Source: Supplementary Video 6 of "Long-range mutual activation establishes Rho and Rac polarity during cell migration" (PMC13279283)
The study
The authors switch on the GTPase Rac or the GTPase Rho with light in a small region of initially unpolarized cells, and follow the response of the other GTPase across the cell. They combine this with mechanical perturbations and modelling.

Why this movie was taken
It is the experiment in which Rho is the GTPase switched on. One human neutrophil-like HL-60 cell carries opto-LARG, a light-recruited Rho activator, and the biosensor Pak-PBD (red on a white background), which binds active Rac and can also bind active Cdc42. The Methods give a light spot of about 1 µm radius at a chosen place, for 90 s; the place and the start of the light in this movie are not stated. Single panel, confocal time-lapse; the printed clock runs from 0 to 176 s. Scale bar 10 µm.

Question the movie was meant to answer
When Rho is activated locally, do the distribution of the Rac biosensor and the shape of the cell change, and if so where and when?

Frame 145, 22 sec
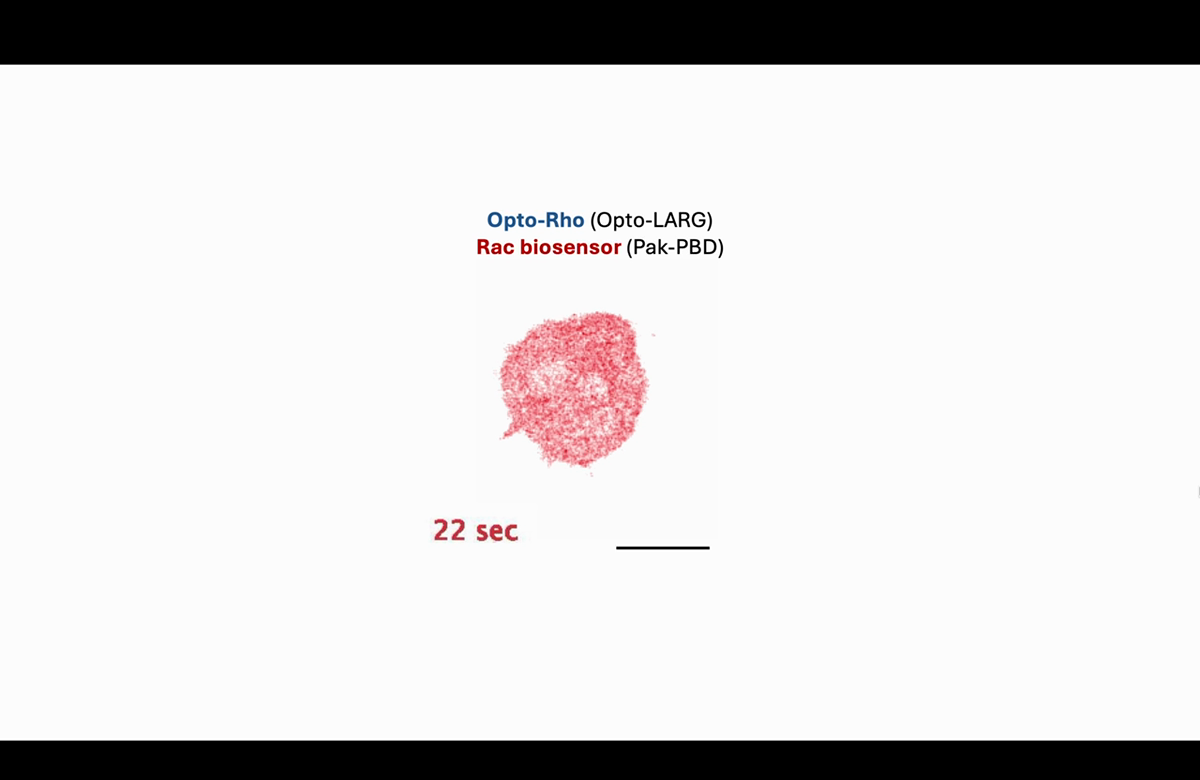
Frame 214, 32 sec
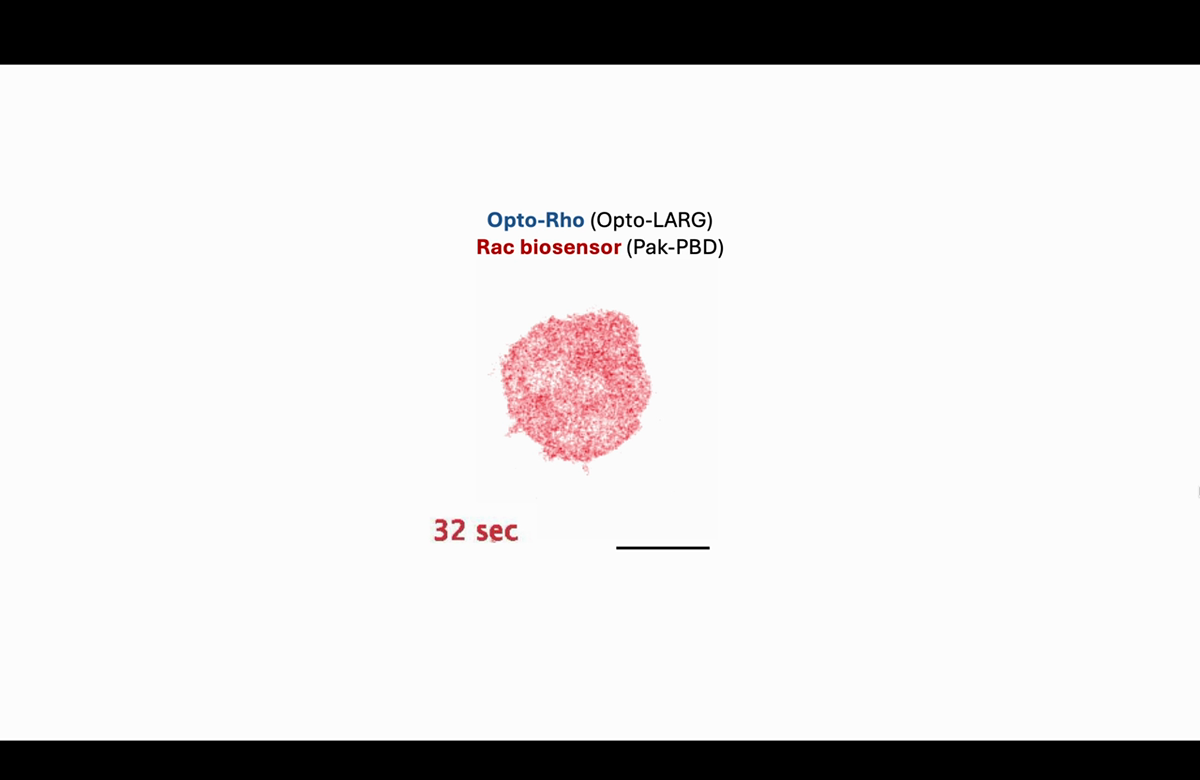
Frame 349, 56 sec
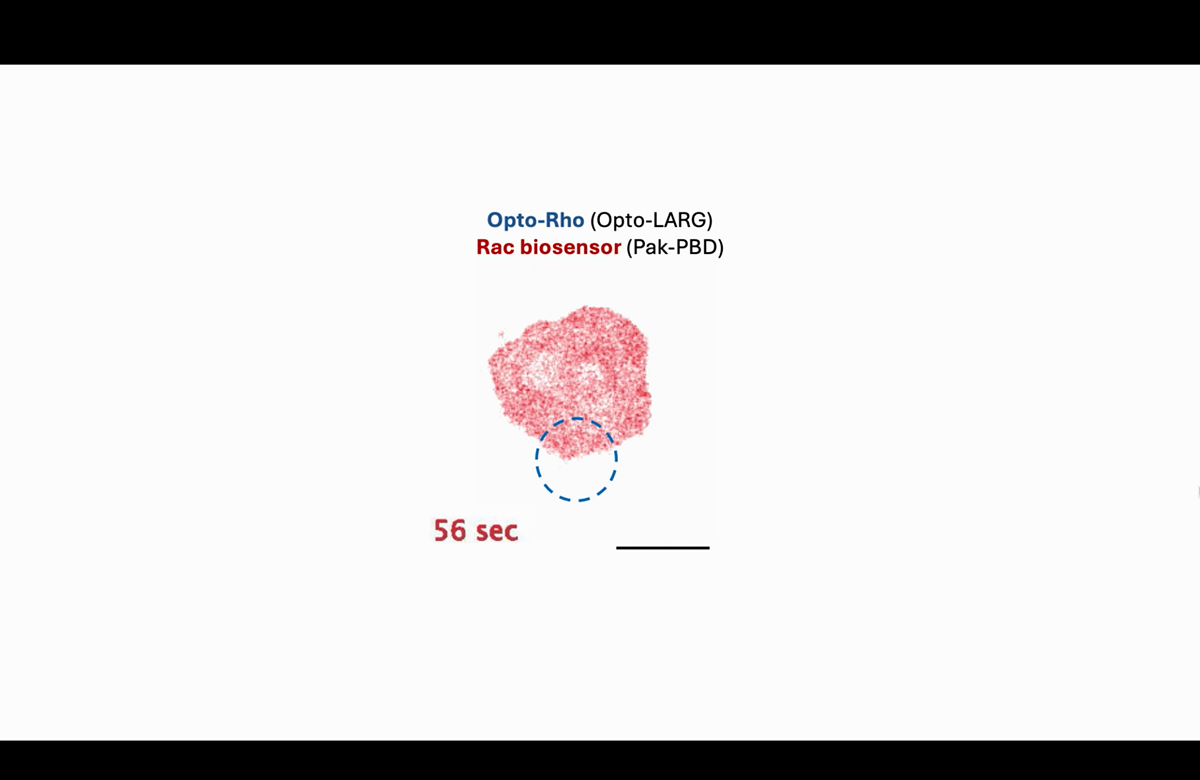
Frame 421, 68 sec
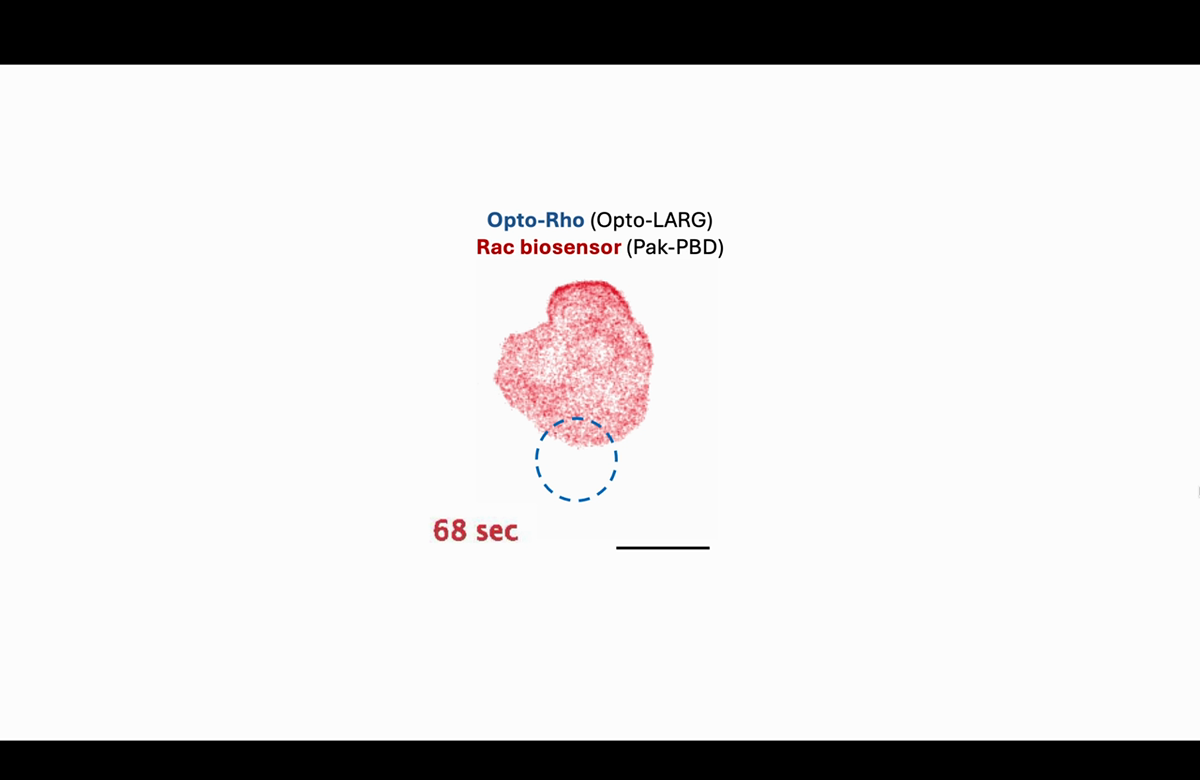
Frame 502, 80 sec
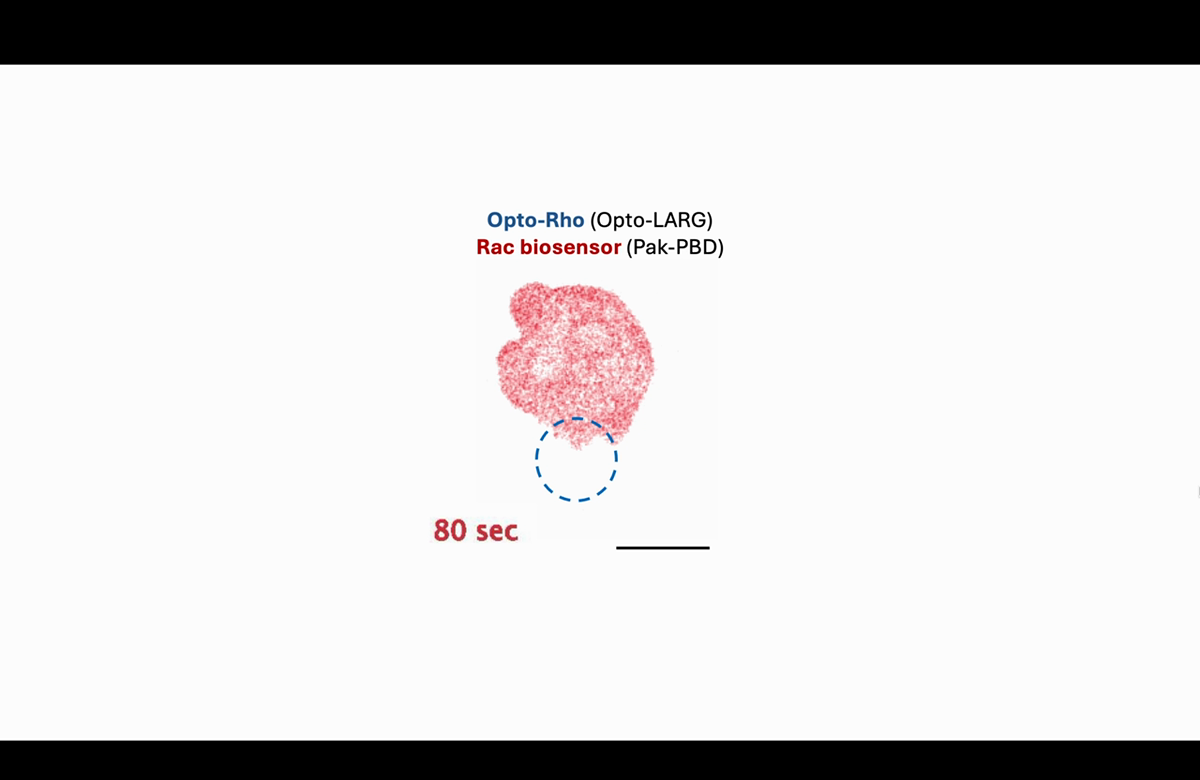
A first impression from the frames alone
Lobe emerges before its Rac band. The far margin throws out a necked lobe between 60 and 62 s. The lobe has no sharp Pak-PBD rim at first; a band appears by 64 s and is strong by 68 s, when the lobe widens more than it advances. The second lobe repeats the order (out at 80 s, edge band from 86 s). Known: blebs start as pressure-driven bulges, and in confined HL-60 cells extension precedes Rac activation (PMC6805013). Inference: remote Rho may promote Rac indirectly, by creating freshly detached membrane where Rac then switches on, rather than only through a cell-wide tension or diffusible signal. Against this, the far edge was already slightly sensor-rich at 58-60 s, and the third Rac rise had no lobe.

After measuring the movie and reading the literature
Bleb first, Rac rim seconds later
In one cell with Rho switched on at one side, two of two membrane bulges on the far side appeared 2-6 seconds before a marker of active Rac lined their edge; a third Rac rise came without a bulge, and the paper already plots and explains the main link.

What this movie cannot test comes first. It shows one cell and one sensor, without a membrane, actin or soluble-volume channel and without an inhibitor, so the order of events is seen here and the cause is not. None of the four other movies I opened pairs opto-LARG with the Rac sensor.

The order is real in two of two lobes. The margin away from the Rho site is intact at 60 s and carries a lobe 2.4 µm long at 62 s. At that time its edge is no brighter than its interior (1.01, interval 0.93-1.12). The ratio is 1.26 at 64 s, about 1.4 at 66-70 s, and 1.05 at 76 s. The second lobe goes from 0.90 at 80 s to 1.22 at 86 s. Six of six mask settings agree; sampling is 2 s.

Three measurements cut against a simple story. The margin was already rising before the first lobe: at 60 s it was 1.25 times the body at the site and 1.32 to the right, where no lobe formed. A third rise at 110-116 s, 1.53-1.60 times the body, came with no lobe. So in this cell blebs are not shown to be necessary for every Rac rise, though the later one could be an after-effect. And a newborn lobe is at once 1.45 times the body, yet only 1.03-1.13 times the body's brightest quartile, as expected if organelle-poor cytoplasm fills it; that early brightness should not be read as membrane Rac.

The proposed reading, that remote Rho promotes Rac by creating detached membrane, is the source paper's own conclusion. Figure 4e averages 36 blebs, flat before and peaking 4-5 s after blebbing. Blebbistatin removes blebs and remote Rac, latrunculin blebs are Rac-rich, and PI3K inhibition suppresses Rac in blebs. Blebbistatin also blocks contraction, and a referee disputed the ezrin-PIP2-PI3K timing, so the molecular chain is less secure than the order. The paper's opto-Rho kymograph of Rac is a simulation.

The order was known earlier: in confined WAVE-null HL-60 cells, extension precedes the same sensor by 6 s (PMC6805013, n = 35).

Verdict: a true observation, already plotted and explained in the source paper. Two small points remain from this one cell: how much of the first brightness is infill, and what drives the lobe-free rise. An inert co-expressed fluorophore and a membrane marker would settle the first.

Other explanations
1. Cytosolic infill. The new lobe is as bright as organelle-poor cytoplasm: core against the body's brightest quartile is 1.03-1.13, although 1.3-1.6 times nearby cytoplasm. Against it as the whole story: the rim later reaches 1.4 times the lobe's own core and decays. Likely for the instant lobe-wide brightness (65%), unlikely for the rim (10%). Untested without an inert fluorophore.
2. Rac first, driving the lobe. For: margin 1.25 times the body at the site at 60 s. Against: the right margin was 1.32 with no lobe there; site against local cytoplasm not clearly raised; published average flat before blebbing. About 10%.
3. A bleb-independent signal (tension, diffusion, general contraction) also raises margin Rac. For: the rise before lobe 1 and the lobe-free rise at 110-116 s. Against: blebbistatin abolishes remote Rac, but it blocks contraction too; latrunculin blebs gain Rac without opto-Rho. As a contributor 35%, as main cause 12%. The late rise may instead be a leftover of the two earlier lobes or an effect of cell shrinkage (area falls over 100-124 s).
4. Sampling, mask or splice artefact. Regular 2 s images and six of six settings agree. Below 3%.
5. Cdc42. ML141 has no effect on the bleb trace (n = 20). Below 5%.

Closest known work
PMC13279283 (source, opened): nearest. Same experiment, same conclusion, averaged timing plus inhibitors. Left over: the instant lobe-wide brightness separate from the later rim (2 lobes), and one lobe-free rise.

PMC6805013 (opened): confined WAVE-null HL-60 cells; extension precedes Pak-PBD by 6 s (n = 35), read as bleb-based positive feedback on Rac. Same sensor, order and time scale; differs in confinement, chemoattractant and no local Rho input.

PMC13364714 (abstract only, a check, not opened): PI3K, PIP3 and Rac1-GTP in stable leader blebs of melanoma; different bleb type.

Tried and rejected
A first rim measure with a loose mask put background in the outer 6 px; replaced by tighter masks. Including the outermost pixel lowers the ratio (0.90 against 1.01 at 62 s). My first version called the 110-116 s brightening mild and the pre-lobe rise weak; with the tighter band they are 1.53-1.60 and 1.25 times the body, so the interpretation was lowered from supported to partly supported. Tubby movies as a volume control were rejected: both probes bind membrane lipid, and the low-affinity movie looks display-saturated in blebs.

